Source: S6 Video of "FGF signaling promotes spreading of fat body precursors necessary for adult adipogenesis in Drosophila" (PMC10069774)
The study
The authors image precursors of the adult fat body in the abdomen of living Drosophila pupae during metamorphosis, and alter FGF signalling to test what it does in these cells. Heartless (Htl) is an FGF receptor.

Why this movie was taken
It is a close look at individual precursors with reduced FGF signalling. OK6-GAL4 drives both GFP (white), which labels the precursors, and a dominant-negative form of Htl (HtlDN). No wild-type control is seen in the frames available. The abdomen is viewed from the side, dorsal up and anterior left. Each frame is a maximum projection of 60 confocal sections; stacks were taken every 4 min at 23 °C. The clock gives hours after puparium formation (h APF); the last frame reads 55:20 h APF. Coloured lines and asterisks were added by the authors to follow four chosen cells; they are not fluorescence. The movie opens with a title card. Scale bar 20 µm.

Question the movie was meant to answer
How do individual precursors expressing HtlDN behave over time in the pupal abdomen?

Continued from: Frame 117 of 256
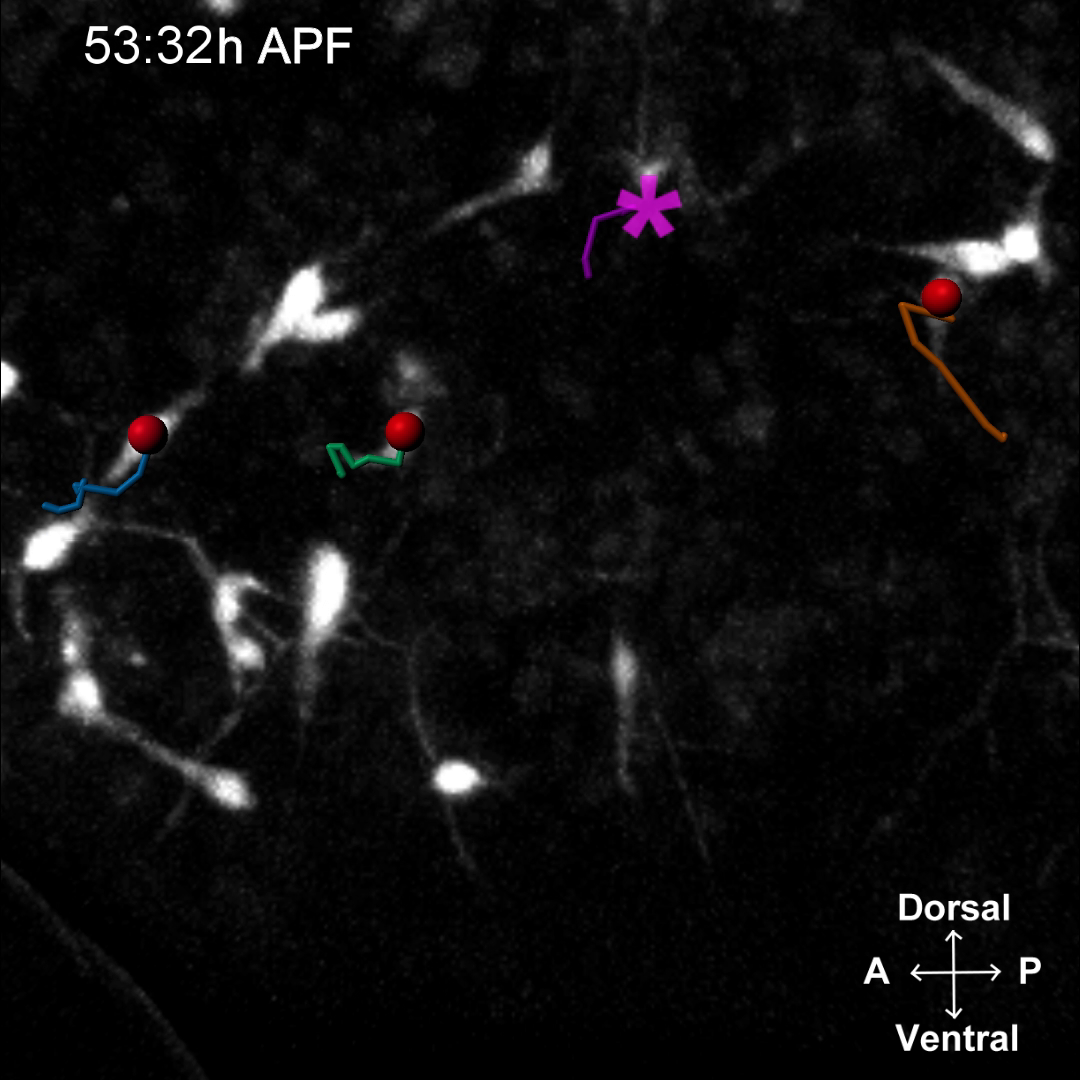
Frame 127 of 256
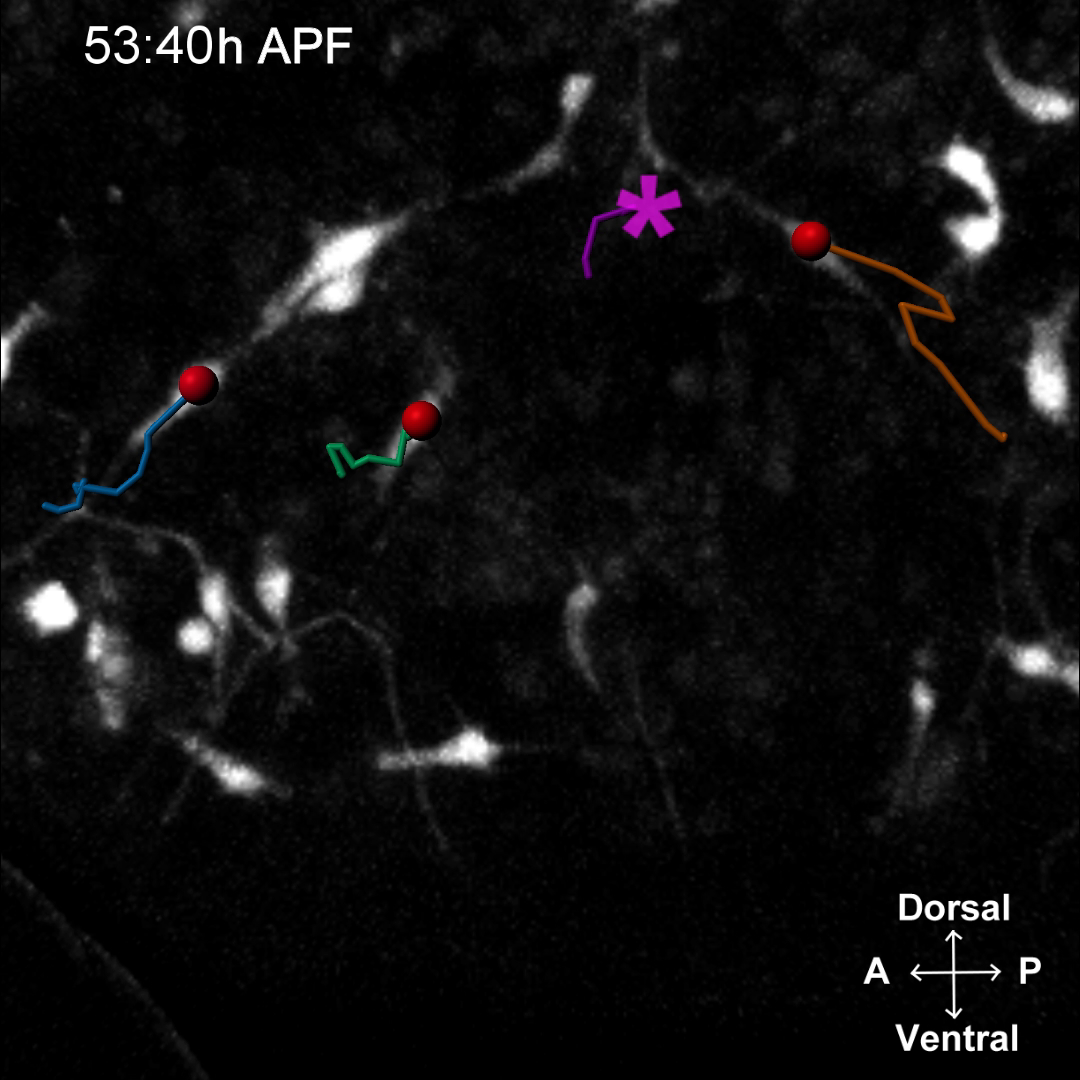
The HtlDN precursors still move in bouts, and two tracked cells make good dorsal progress, so low FGF signalling has not abolished net dorsal migration. The most anterior one hardly advances for 4 min while its front process lengthens to the tail of its bright neighbour, then its body follows dorsally and posteriorly. With the elongated cell ahead, they now form a near-continuous chain. They may pull on one another or share a track, possibly an axon.

My contact-reversal idea weakens: the posterior tracked cell's retreat was brief, and it now speeds anteriorly and dorsally, stretched toward the thread at the asterisk. The respread cell it met retracts its pointed process and compacts; an arc then joins two bodies there, more likely two touching cells than a division, as both were already present.

Ventrally, the compact body extends a broad anterior process, so its rounding was reversible. The most anterior ventral cell instead loses its tail and rounds up, perhaps loosening its grip, but it remains visible.

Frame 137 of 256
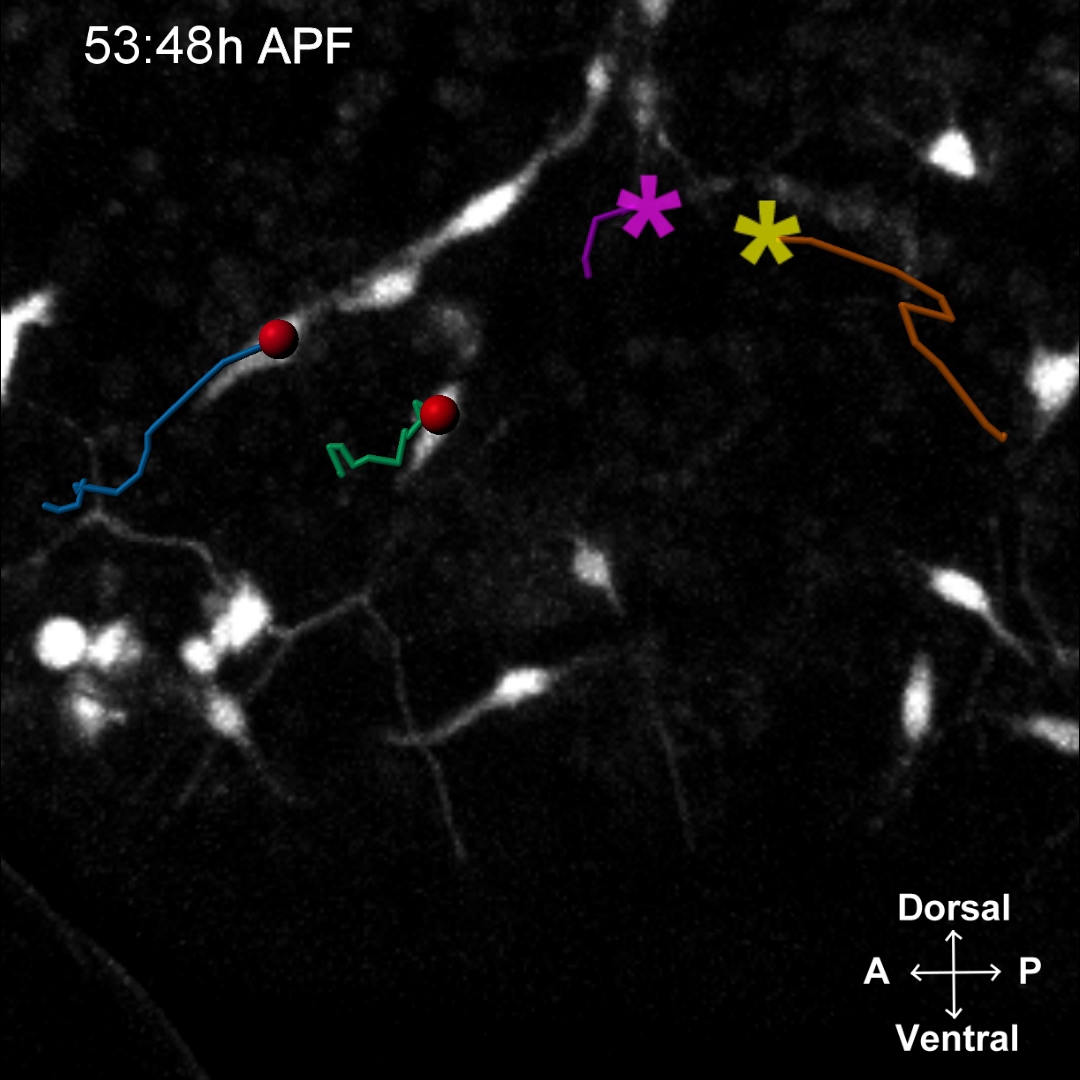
A second tracked HtlDN precursor is now scored as lost, and it did not round up first. The posterior tracked cell slows to a short step, still stretched out with a trailing tail, and within the next 4 min an asterisk replaces it. Its sharp body is gone, leaving only a diffuse band of similar length just dorsal to its last path, while the axon-like threads nearby stay sharp. That fits a sudden loss of grip followed by drifting inward out of the imaged depth, but the band could be another, deeper cell.

Rounding is again a poor predictor of loss: two ventral cells shrink to small spheres, then extend again, each within 4 min. The most anterior ventral cell stays round, so its fate is open.

Elsewhere attachment holds. The anterior chain advances dorsally and posteriorly, and its bright lobed member resolves into two bodies in line, so those cells probably share a track or contacts.

The two dorsal cells joined by the arc end as one compact body. They may now overlap, or one may have sunk or moved out of view; fusion cannot be excluded.

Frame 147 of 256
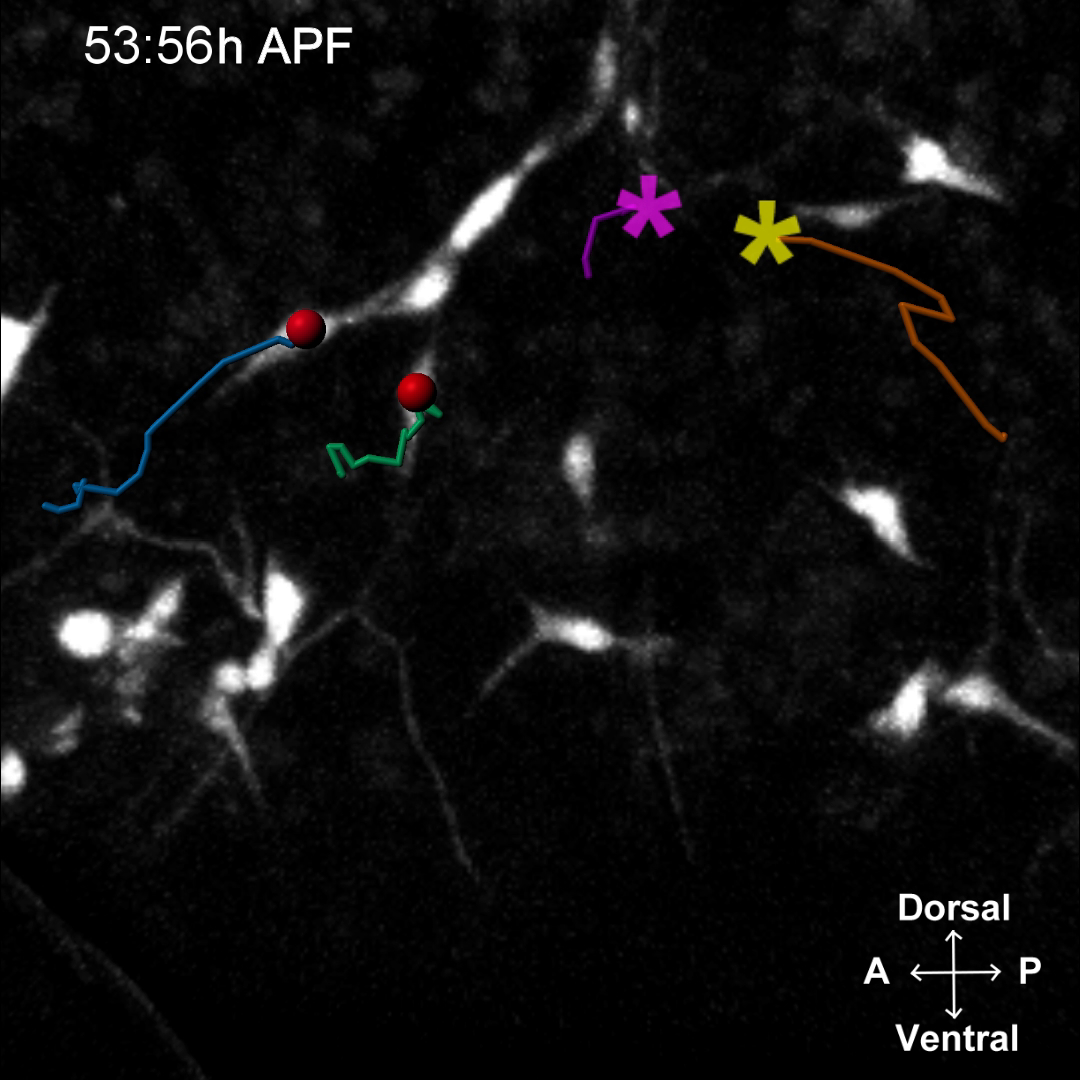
The HtlDN precursors in the middle and posterior flank now move largely dorsally, so directed crawling survives low FGF signalling. Three untracked cells advance steadily over 8 min: one posterior cell goes dorsally and anteriorly, and two in mid-flank go dorsally, the more ventral one also posteriorly and dragging a long process. That trailing process suggests the rear stays adhesive while actomyosin pulls the body forward.

Within the anterior chain, the leading body nearly stalls while the two cells behind close up on it, so the cells are not moving as one towed unit.

Beside the second asterisk, the diffuse band sharpens into a spindle-shaped cell. This could be a deeper neighbour spreading, or the "lost" cell regaining hold, so permanent loss is not proven here.

The middle tracked cell edges about 4 µm dorsally and anteriorly, thinner and dimmer, and a small body just dorsal to it appears, then vanishes. It may be loosening or just stretching. The most anterior ventral cell remains round without leaving.

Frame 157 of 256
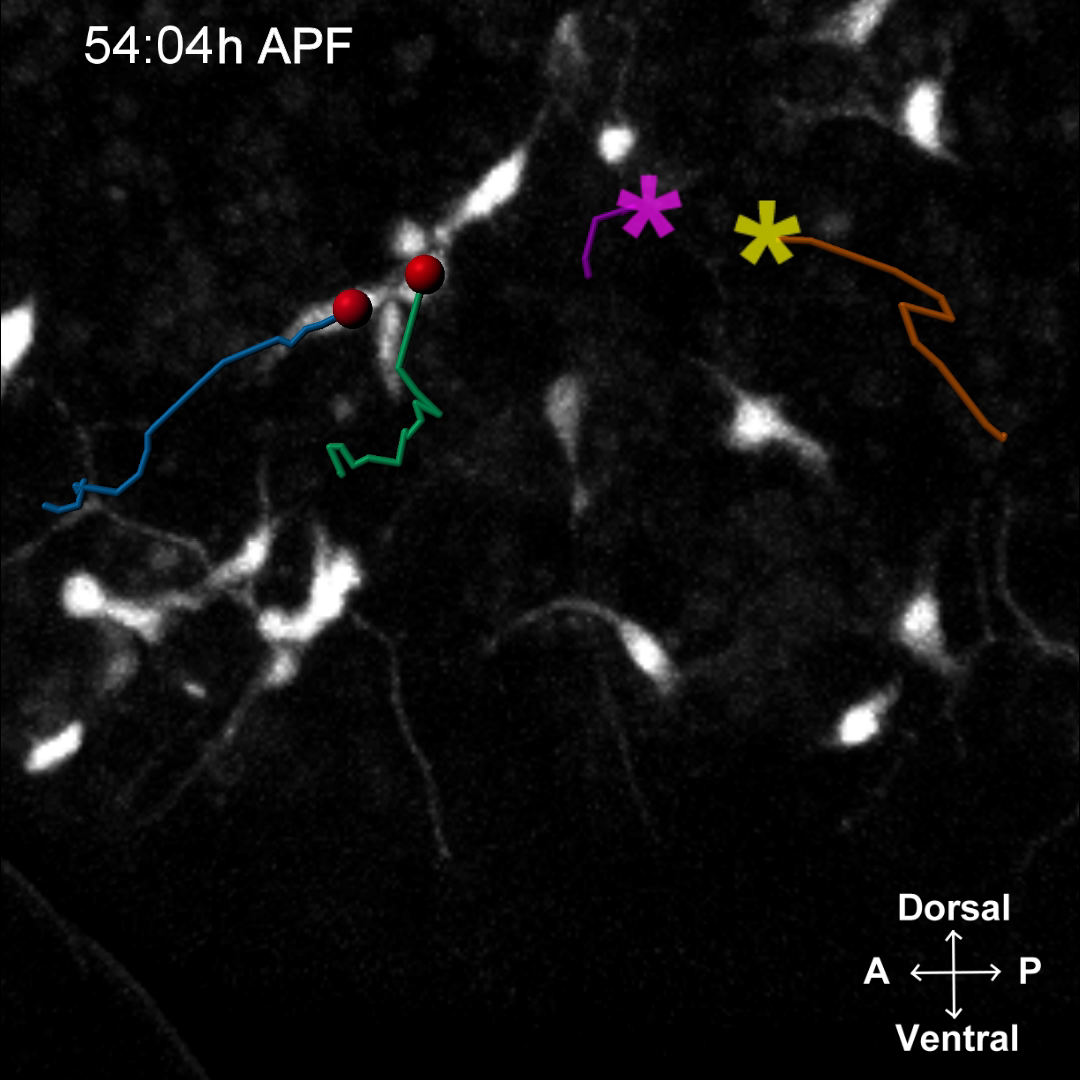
The HtlDN precursors still crawl and recover their shape, but direction varies between neighbours. The middle tracked cell edges dorsally for 4 min, then its marker leaps dorsally to the anterior chain, much farther than the axon-like threads shift. Its streaked body follows less far, so this may be a front-first surge along a shared track, or a swap of identity where cells overlap. That weakens my idea that it was loosening.

The most anterior ventral cell stays round for 4 min more, then a bulb with a thick posterior process occupies its place; if this is the same cell, even prolonged rounding can be reversed.

In mid-flank, the more ventral untracked cell turns posteriorly and then ventrally with its long rear process still out, while the posterior one keeps going dorsally and anteriorly. Two touching ventral posterior cells part in opposite dorsoventral directions.

The spindle beside the second asterisk fades within 4 min and is gone by 8, so any regained hold was brief. It may have sunk out of the imaged depth.

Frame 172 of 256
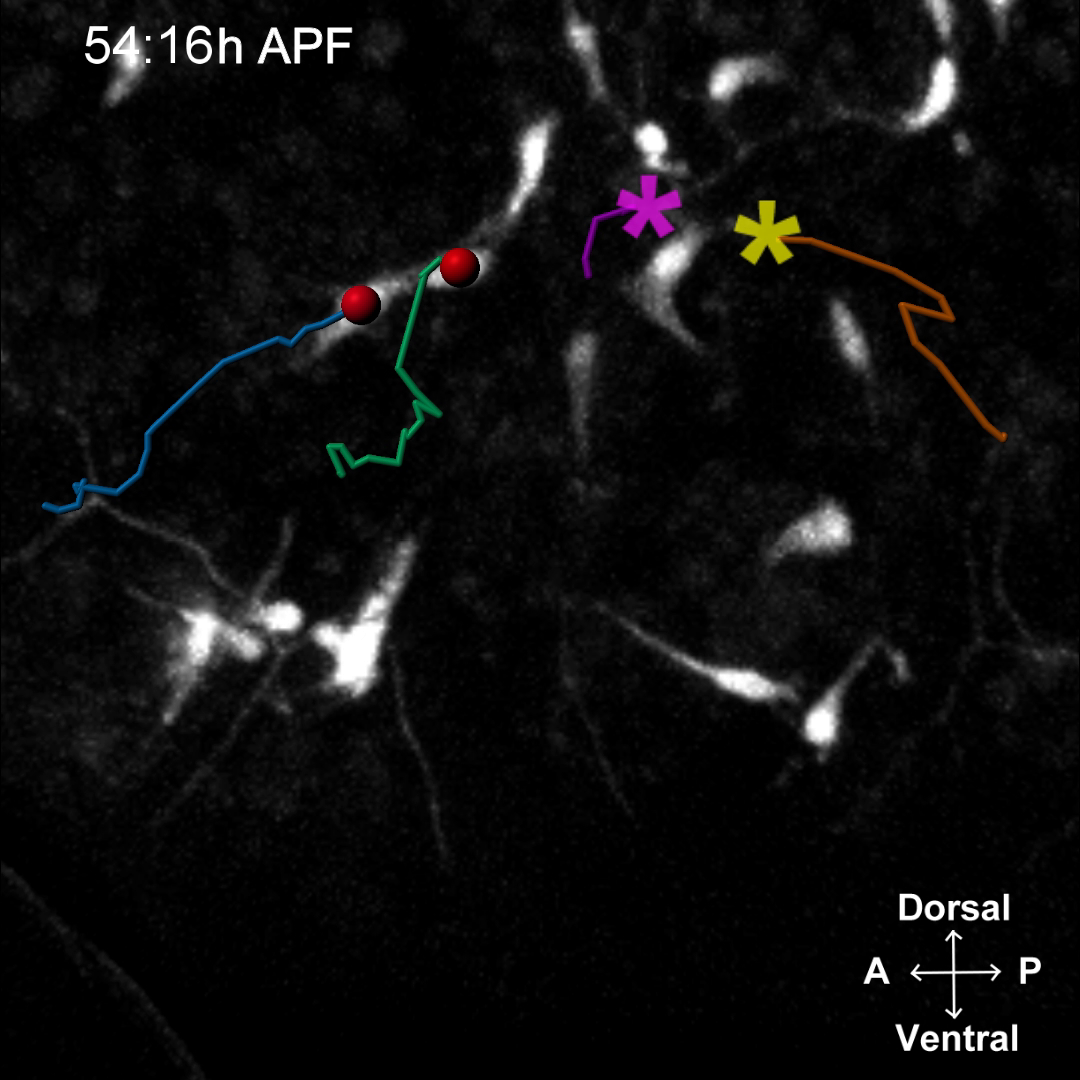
The HtlDN precursors keep crawling and gathering, and no further tracked cell is lost in these 12 min. The two remaining tracked cells edge only slightly posteriorly within the anterior chain, while the streak trailing the middle one fades and is gone. This fits my front-first surge, with the rear retracting into the chain, although a second cell may simply have faded. The chain's leading body shortens, then lengthens dorsally.

In the anterior ventral group, a rod-shaped cell advances dorsally and posteriorly until it touches a neighbour by the axon-like threads. Contact or a preferred substrate may draw cells together there. In mid-flank, one cell moves dorsally and anteriorly toward the first asterisk, while the long-tailed cell heads posteriorly to a compact ventral neighbour.

Fading alone is weak evidence of detachment: a posterior cell probably thins to a faint streak, then reappears as a broad body 4 min later. A spindle also emerges ventral and posterior to the second asterisk, but whether it is the lost cell is unclear.

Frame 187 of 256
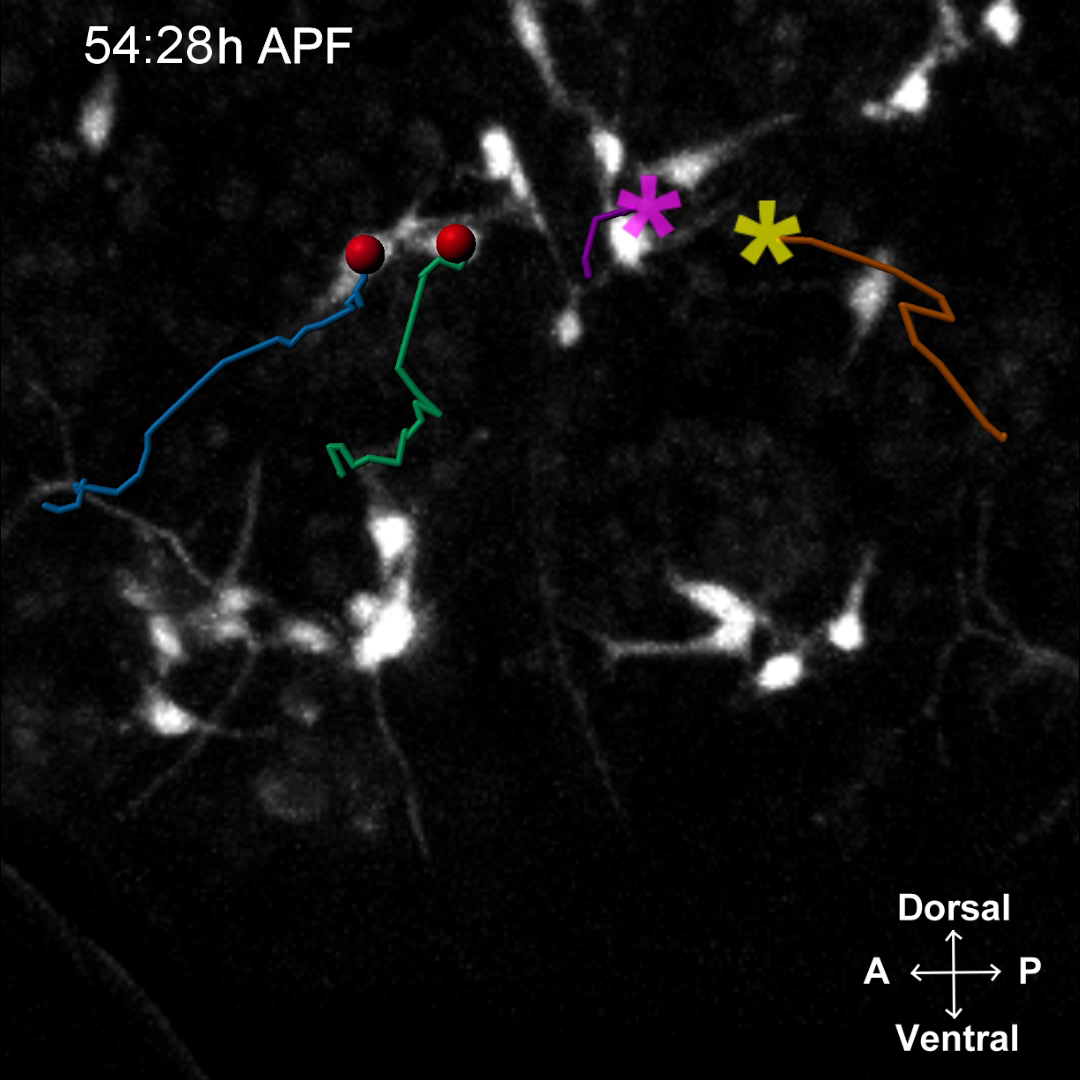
The HtlDN precursors keep extending and contracting, and they gather more, with no further tracked cell scored as lost. Four converge in the ventral posterior flank: one crawls ventrally and anteriorly to meet the long-tailed cell, while a small body brightens at the end of the compact cell's process. Others close in around the first asterisk, one from the dorsal side drawing out a long rear process. Adhesion between cells or a shared substrate could hold these groups.

The axon-like threads themselves drift slightly anteriorly and dorsally, so the middle tracked cell is nearly stationary within the tissue, whereas the most anterior one makes real dorsal progress. The chain's leading cell swings its tail away from them, so their contact is probably not permanent.

In mid-flank, a cell advances dorsally for 8 min, then stalls and retracts its tail into a small sphere, possibly loosening. The spindle near the second asterisk first carries its body ventrally, then crawls dorsally past where it began, so it looks attached. Anteriorly, a ventral cell's dorsal process fills into a second body, either its cell body moving forward or a separate neighbour.

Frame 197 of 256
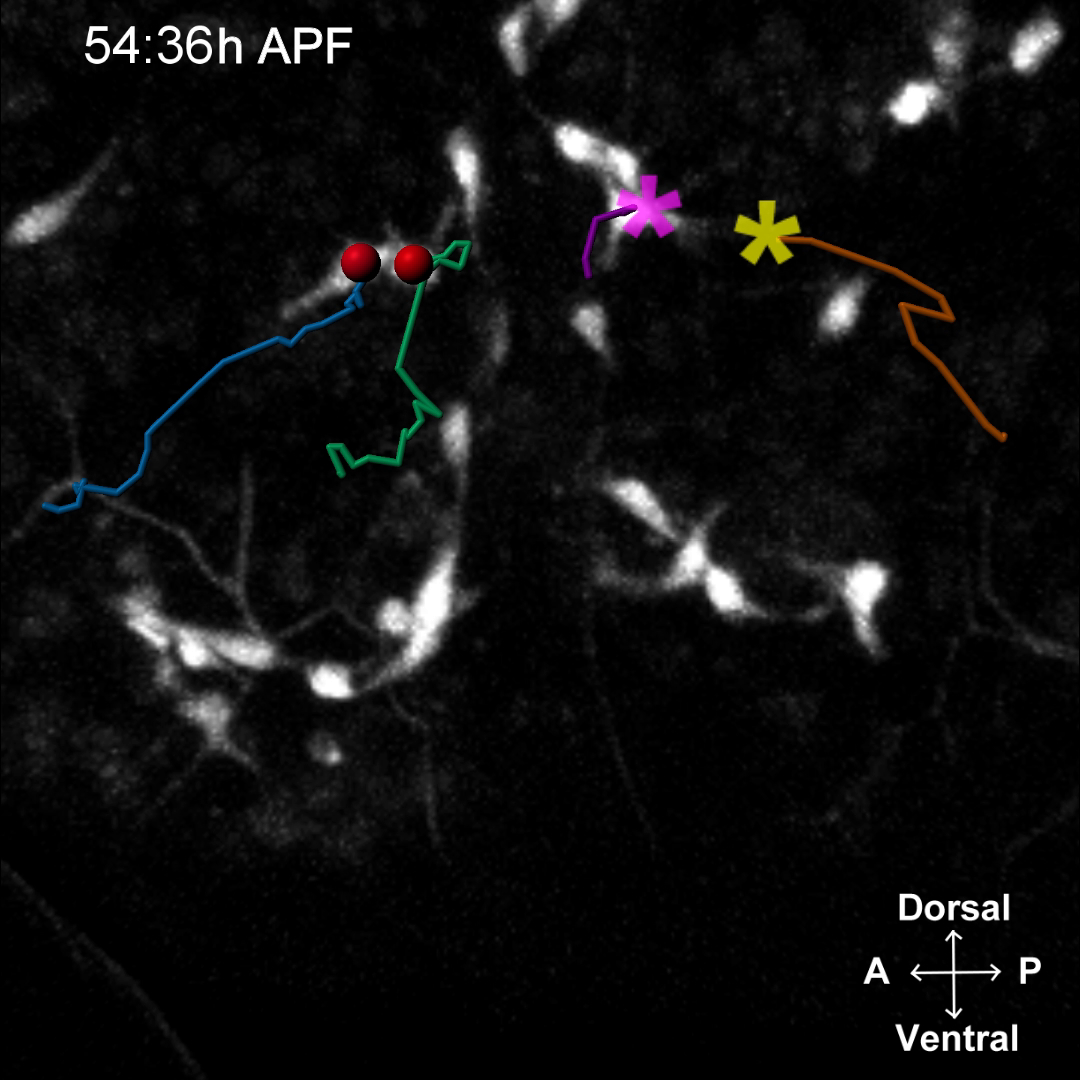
The HtlDN precursors break up one cluster while stringing out another, which shows that low FGF signalling leaves their contacts dynamic. In the anterior ventral group, a cell crawls dorsally and posteriorly out of its packed neighbours, drawing out a long rear tail that still reaches them. In the posterior ventral group, the V-shaped, long-tailed "cell" resolves into two bodies, and they form a chain with two neighbours as most of the group shifts dorsally. Thin processes between them could transmit pull, or they may simply follow one another's path.

A correction: the small mid-flank sphere I thought might be loosening puts out a ventral tail again, so it probably still grips. The spindle near the second asterisk instead retracts its tail.

Direction still varies: far anteriorly a cell moves ventrally, faster in the second 4 min, with its tail trailing dorsally. The middle tracked cell backs anteriorly toward its nearly stationary partner. Beside the first asterisk a bright body dims within 4 min, but overlap prevents calling this detachment.

